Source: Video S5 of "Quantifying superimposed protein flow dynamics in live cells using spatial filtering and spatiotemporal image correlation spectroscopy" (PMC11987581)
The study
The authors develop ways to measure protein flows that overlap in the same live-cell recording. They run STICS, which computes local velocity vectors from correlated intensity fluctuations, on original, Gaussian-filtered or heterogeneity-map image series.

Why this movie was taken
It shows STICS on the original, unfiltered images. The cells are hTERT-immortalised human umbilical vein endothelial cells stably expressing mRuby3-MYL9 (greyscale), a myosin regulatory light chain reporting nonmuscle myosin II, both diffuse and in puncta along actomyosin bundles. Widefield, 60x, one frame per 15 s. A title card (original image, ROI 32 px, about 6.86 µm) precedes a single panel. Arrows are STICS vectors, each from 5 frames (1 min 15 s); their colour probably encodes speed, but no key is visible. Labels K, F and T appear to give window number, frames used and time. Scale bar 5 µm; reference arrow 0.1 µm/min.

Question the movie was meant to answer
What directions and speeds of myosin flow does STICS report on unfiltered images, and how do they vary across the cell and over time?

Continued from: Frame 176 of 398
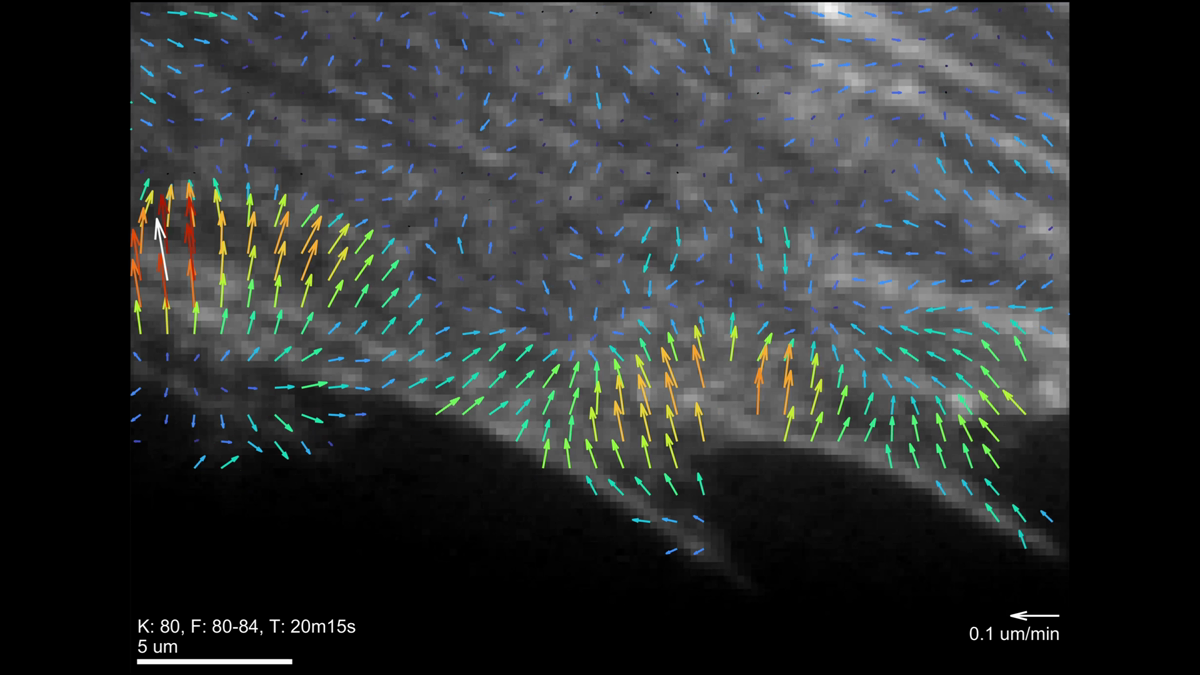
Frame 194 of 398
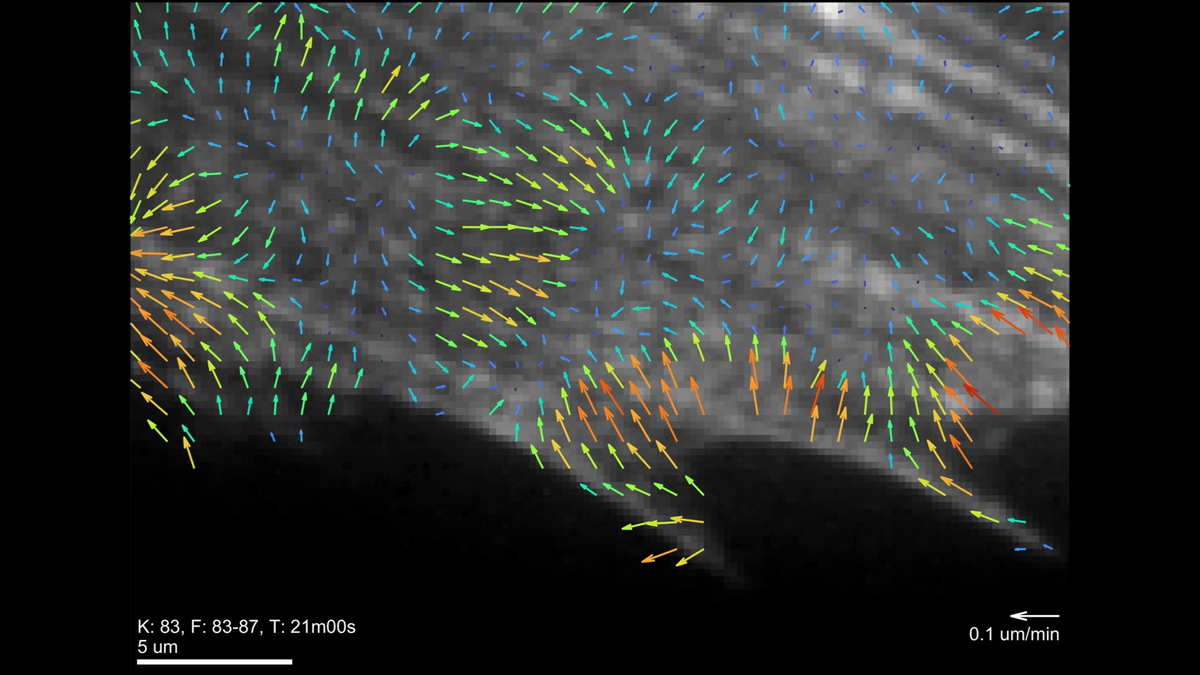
Myosin movement spreads from the rim into the interior over 45 s, weakening my picture of a still, anchored cell body. At 20 min 15 s the interior barely moved. By 21 min, one stream runs from the mid-interior toward the bundles at about 0.09 µm/min, slowing where weaker flow from the bundle side meets it, while another heads away toward the far side. Their separation suggests local loss of tension between two contractile regions, or new myosin assembly there; interior MYL9 signal is now about a fifth brighter than at 17 min, so accumulation is plausible. In this low-contrast cytoplasm, fluctuating diffuse MYL9 could also create the streams.

At the MYL9-rich patch, inward flow fades and turns nearly parallel to the margin, joining the far-side stream. The patch has lost about a third of its peak signal, and the faint sheet outside it begins to draw back by a few tenths of a micrometre. The concave arc and process side strengthen to about 0.1 µm/min after a brief easing, consistent with renewed contraction. Most bundles stay nearly still, and opposing streams argue against simple drift. The first and last windows share only two of five images.

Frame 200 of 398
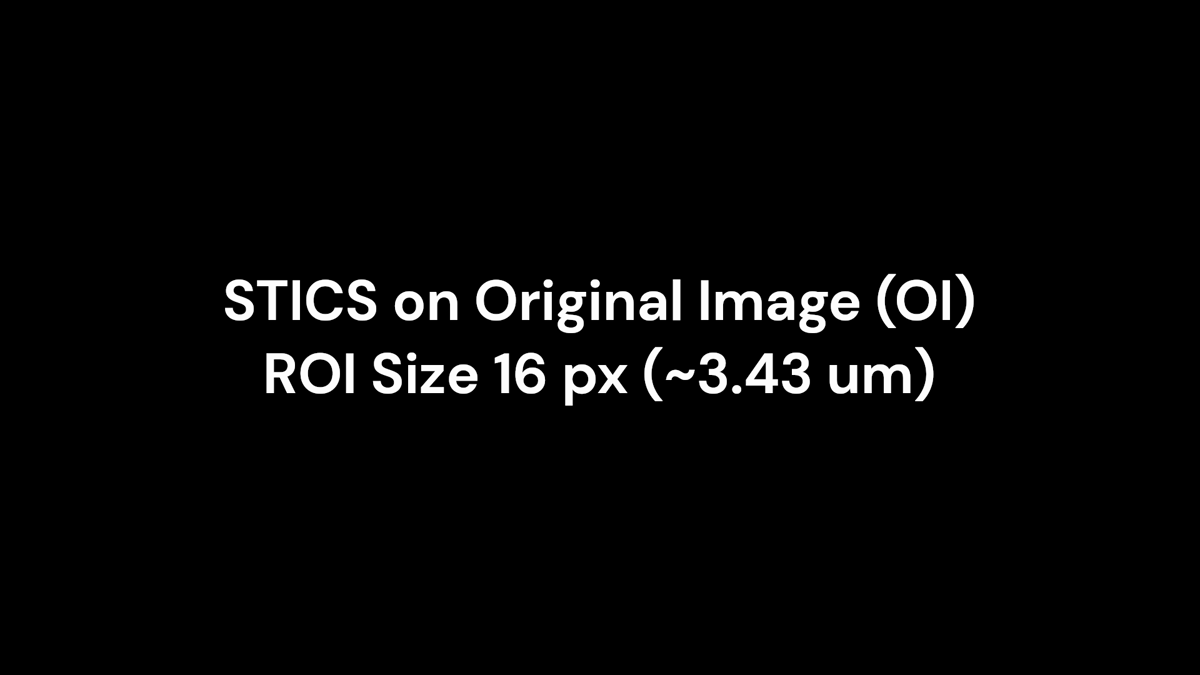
No cell is visible in this frame, so myosin behaviour after 21 min is unknown. A second title card announces another unfiltered analysis with regions half as wide (16 px, about 3.43 µm), probably of the same cell.

For the actomyosin, this tests how local the flows are. Vectors so far sit under 1 µm apart but each averages about 6.86 µm, so neighbours share most of their signal. The broad streams I described, including the one from mid-interior toward the bundles, may therefore reflect a few moving MYL9 features rather than a network moving together, and I gave their coherence too much weight.

If the cortex truly contracts, inward flow should persist in a narrower band beside the process and along the concave arc. Smaller regions should also mix fewer bundles with the diffuse pool between them. However, each holds only a quarter of the pixels, so newly scattered directions could be noise rather than independent myosin movements.

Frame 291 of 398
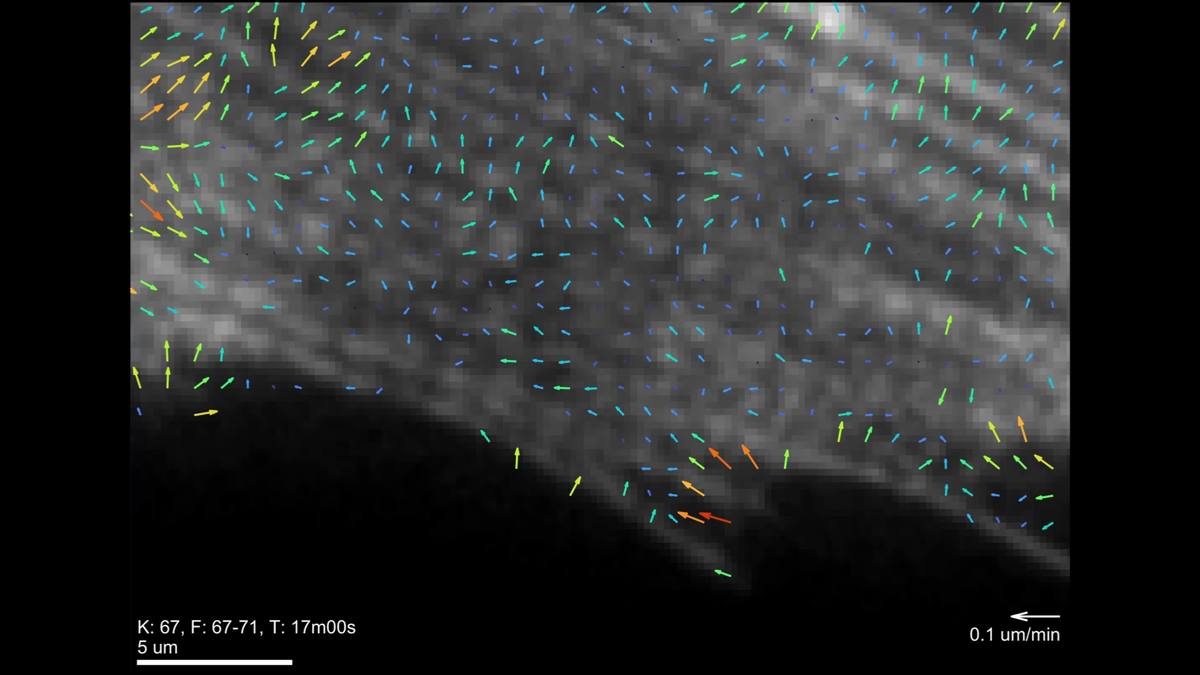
The system is not later in time: the clock returns to 17 min, so this is the same myosin movement resolved in regions half as wide. Inward flow survives, concentrated on the side of the process facing the concave arc (about 0.06-0.07 µm/min by arrow length) and at the arc's far end, with gaps between. This supports local cortical contraction, perhaps strongest where the margin bends near adhesions, but edge contrast could still contribute.

The oblique stream I described at 17 min now separates at the cell's far side into one branch heading deeper and another toward the MYL9-rich patch, opposed there by short inward vectors from the margin. The wider regions had blended them, so myosin may briefly converge at the patch.

Crosswise drift persists over parts of the bundles, while mid-interior vectors are short and form small groups of differing direction. Neighbouring regions still overlap, so these groups could be independent domains of actomyosin or noise. Missing vectors are probably failed estimates, not evidence of still myosin.

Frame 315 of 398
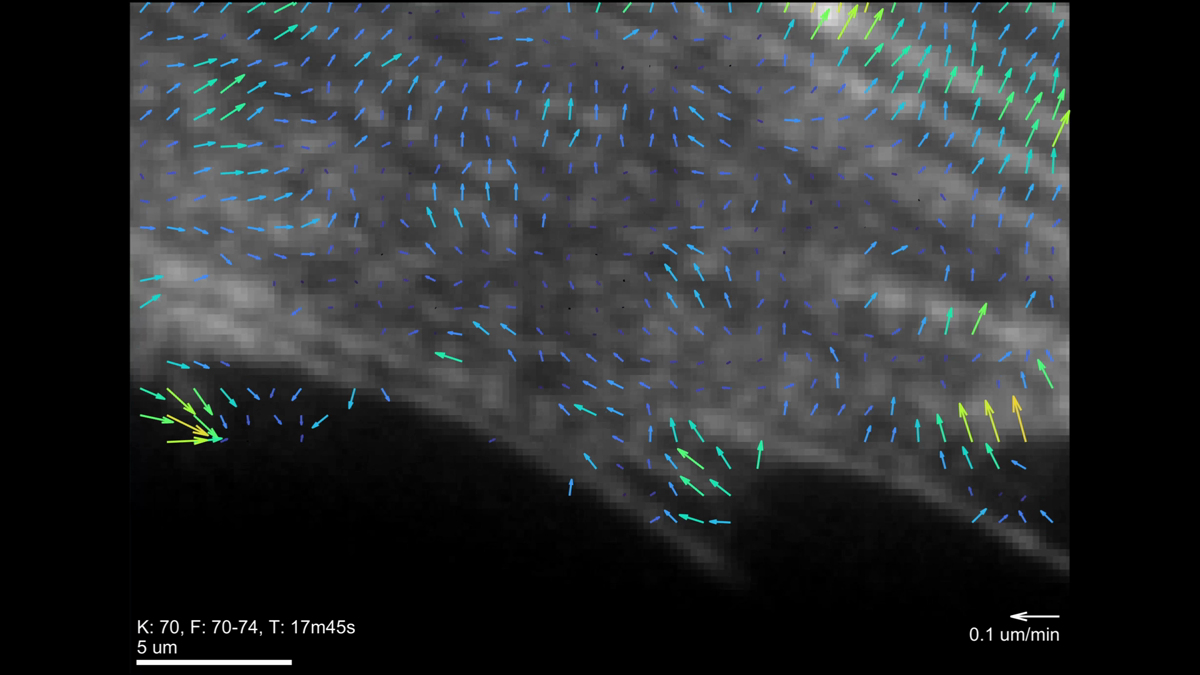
Myosin movement strengthens around the bundles over 45 s while the far side mainly changes direction. Near the bright focus and along the neighbouring bundles, vectors roughly double, from about 0.025 to 0.05 µm/min, and align into one drift across the bundles' long axes, away from the margin. The bundles themselves shift the same way, by about 0.1 µm. This suggests several bundles carried together through a cross-linked network, and means I discounted flow coherence too heavily at the second title card. On the far side, the branch toward the MYL9-rich patch turns into the mid-interior at nearly the same speed, so convergence there was brief.

Inward flow persists beside the process and strengthens at the concave arc's far end, consistent with continuing local contraction. Beyond the patch, inward vectors turn sideways, then outward. The area they cover is not empty: a faint, MYL9-poor sheet has begun to extend there, 0.5-0.9 µm beyond its 17 min limit. Cell-edge protrusion is therefore a better explanation for the outward flow than noise, although signal this dim makes individual vectors unreliable.

Arrow length and colour disagree between windows, so the relative changes are safer than absolute speeds.

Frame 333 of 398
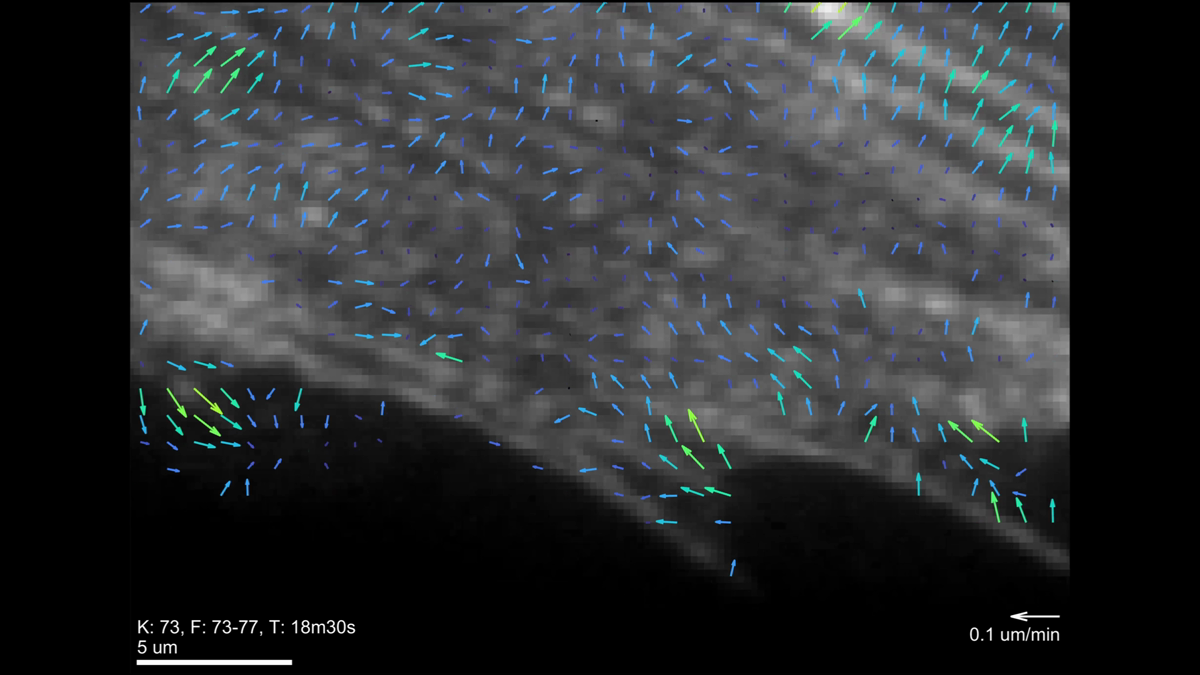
Myosin movement across the bundles rises briefly, then ebbs. Near the bright focus and along the neighbouring bundles, the shared crosswise drift is strongest at 18 min and has shortened by 18 min 30 s without reversing. The bundles keep their spacing and have moved together by about 0.3 µm since 17 min, so a cross-linked network was probably carried inward and then met resistance. That displacement, about 0.2 µm/min, is several times what the arrows over the bundles report. Just interior to the MYL9-rich patch, flow quickens parallel to the margin until about 18 min 15 s, then slows and tilts deeper into the cell.

Inward flow holds beside the process. At the concave arc's far end it weakens and turns oblique, while a small inward group appears behind the middle of the arc, so contraction, if that is the cause, probably shifts between sites.

The patch itself yields few usable vectors, and the outward ones lie over the faint sheet that has grown 1.1-1.5 µm beyond its edge. The outward flow seen with wider regions therefore probably mixed interior movement with signal from this protrusion. The slowing by the bundles matches the wider regions, but those used the same images.

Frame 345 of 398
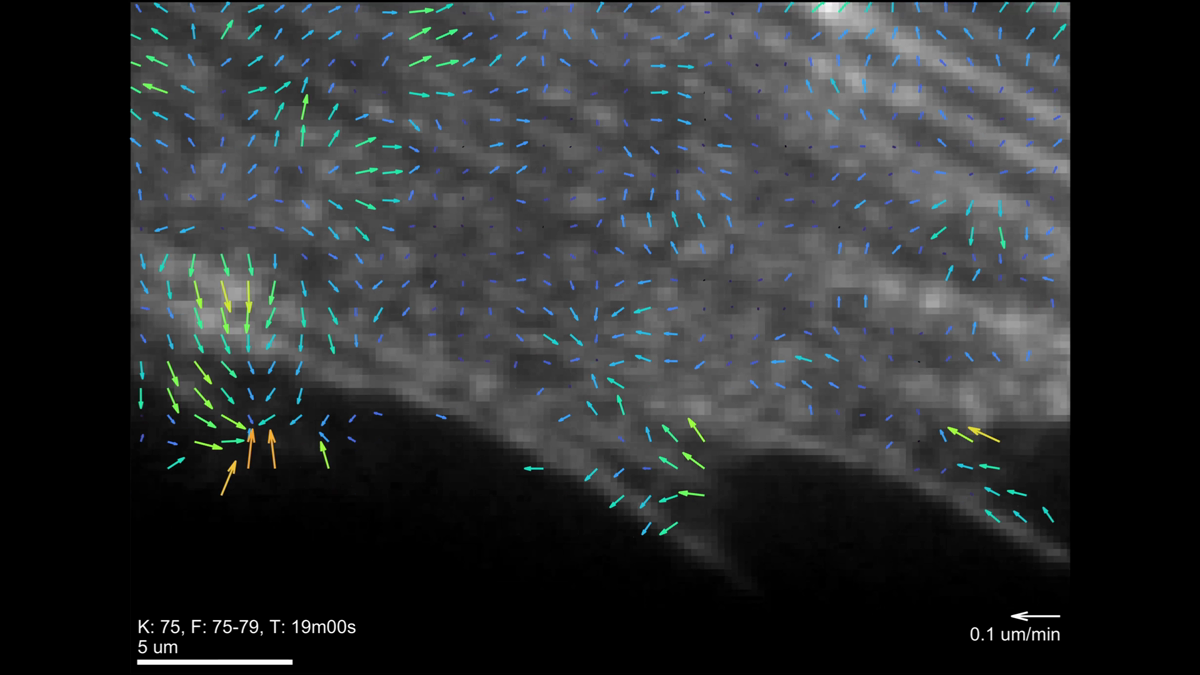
The MYL9-rich patch itself now moves outward, while myosin behind it heads deeper or sideways. Over 30 s, the patch goes from few usable vectors to coherent flow toward the margin, at about 0.07 µm/min by arrow length, and its brightest part becomes more compact. The outward flow is therefore not only blended interior and edge signal. It accompanies continued growth of the faint, MYL9-poor sheet in front of the patch, which now reaches 1.7-2.0 µm beyond its 17 min limit. Local extension with deeper actomyosin still pulling inward could split the flow this way, but myosin leaving the inner side of the patch, which has dimmed by about a tenth since 17 min 45 s, could shift its centre similarly. The strong opposing vectors farther out begin around the faint sheet's outer limit, so that convergence is uncertain.

The bundles' shared crosswise drift lasts until 18 min 45 s, then fades, with a small group reversing toward the margin; the bundles themselves stop after a net displacement of about 0.3 µm. Inward flow persists obliquely at the concave arc's far end, but near the process it turns increasingly sideways and is largely lost behind the arc's middle, consistent with patchy contraction.

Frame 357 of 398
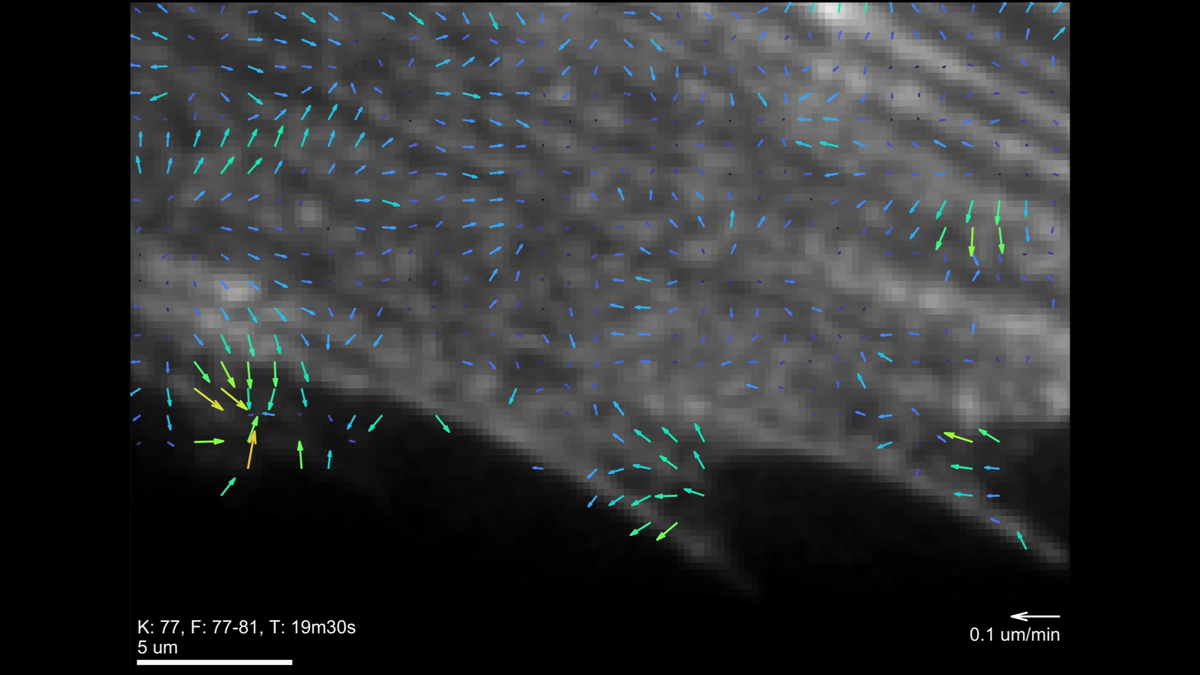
The MYL9-rich patch's outward movement subsides from its inner side, leaving outward flow mainly at its outer edge and over the faint sheet in front. By arrow length, vectors at its brightest focus fall over 30 s from about 0.06-0.07 to 0.03 µm/min and tilt along the margin. The sheet reaches its greatest extent, about 2 µm beyond its 17 min limit, and now contains more MYL9, while the dense outline next to the patch has moved only about 0.2 µm. The cell has thus spread a thin sheet without carrying its myosin-rich cortex forward. The steady 0.1 µm/min outward flow seen here with wider regions probably blended the patch with MYL9 entering this sheet.

Between the bundles, the small group moving toward the margin strengthens in both windows, from about 0.04 to 0.06 µm/min, while neighbours barely move. Locally unequal tension could cause this, but so could MYL9 exchange in the dim gap between bundles, since the bundles hold their positions over this interval.

Inward flow persists on the arc-facing side of the process and, slightly weaker, at the arc's far end. The dim web between the process and the arc has lost over a third of its signal since 17 min, so withdrawal of this web probably contributes to the localised inward flow.

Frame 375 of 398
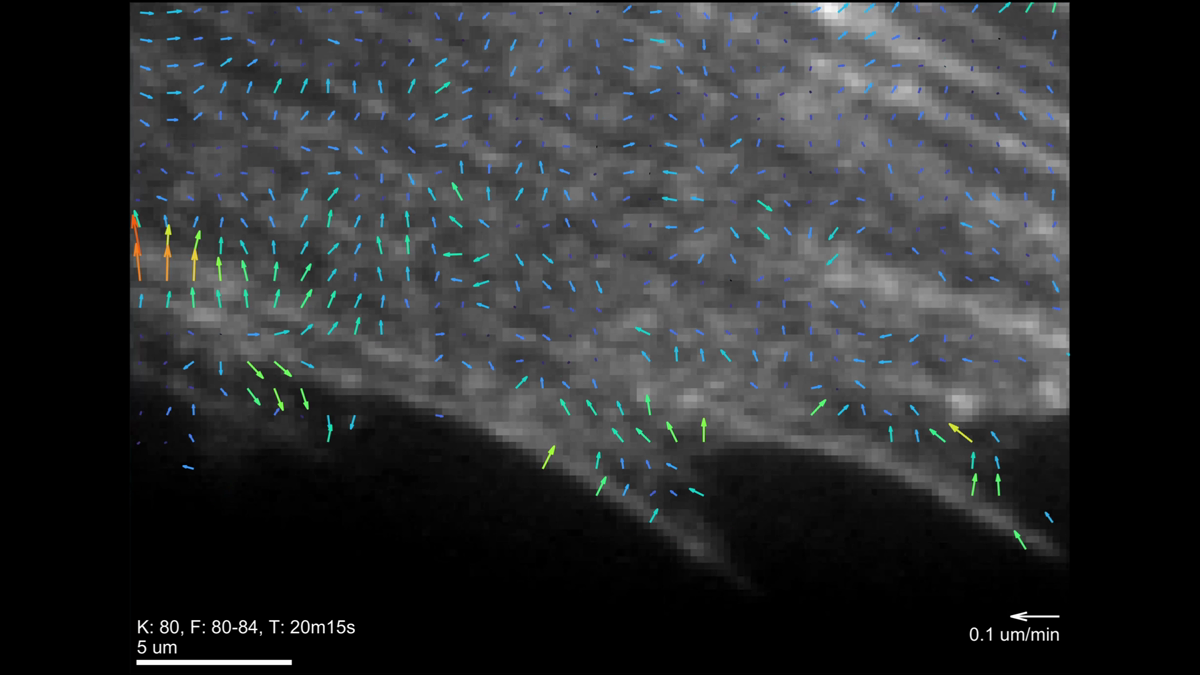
Myosin just behind the MYL9-rich patch switches to coordinated inward movement, which builds until 20 min and then begins to ease. Vectors there turn away from the margin by 19 min 45 s, and by arrow length reach about 0.08 µm/min at the cell's far side before shrinking over much of the patch. There the MYL9-dense boundary withdraws about 0.4 µm in 45 s. A smaller outward group persists over the faint sheet, which stays extended, so the patch is being parted rather than compressed. Its bright focus dims and fragments without clearly travelling inward, so myosin disassembly or redistribution may contribute alongside contraction.

Inward flow beside the process and at the arc's far end also peaks at 20 min, while the bundles' reversed group disappears and many vectors there briefly point away from the margin. This shared timing suggests a common rise in contractility, but a small image shift could add the same component. It cannot explain the persisting outward flow or the strong local differences. The first and last windows share two images.

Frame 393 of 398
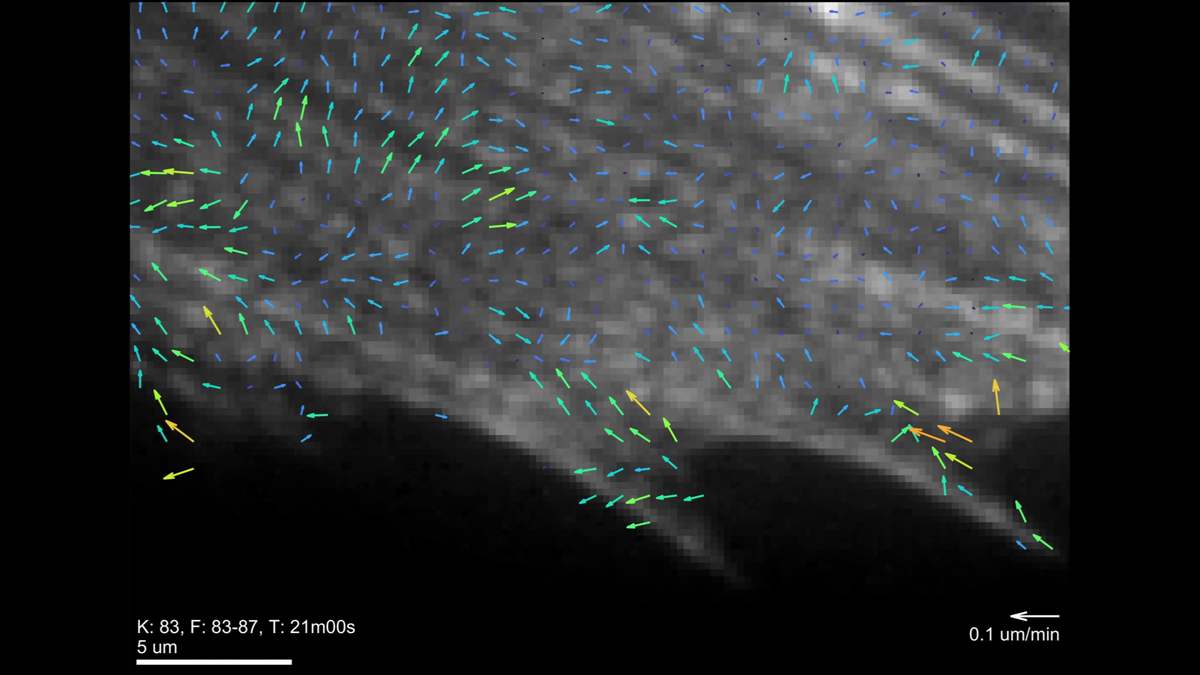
Inward myosin movement behind the MYL9-rich patch holds near 0.07-0.08 µm/min until 20 min 45 s while narrowing toward the cell's far side, so the easing I noted was retreat to a smaller area rather than the end of the pull. By 21 min it weakens and turns along the margin. The outward group at the patch's outer edge is nearly gone as the faint sheet it covered draws back by 0.3-0.9 µm from its greatest extent, so protrusion here has given way to partial retraction. At the extreme far side the dense boundary now lies about 2 µm inside its 17 min position. MYL9 in the patch has fallen by about a third from its peak and looks more like a faint oblique strand, perhaps from local realignment or myosin turnover.

Meanwhile the interior divides: one stream heads deeper and toward the bundles, another toward the far side, each locally near 0.06 µm/min. The smaller regions thus support the divergence seen earlier with wider ones, though not independently, and loss of tension between contractile areas remains a guess.

Inward flow strengthens beside the process and at the arc's far end, consistent with local contraction: the arc's margin next to the process has withdrawn about 0.7 µm in 4 min. Many vectors at 21 min share a far-side component, so a small image shift may contribute, but it cannot explain the stream toward the bundles.

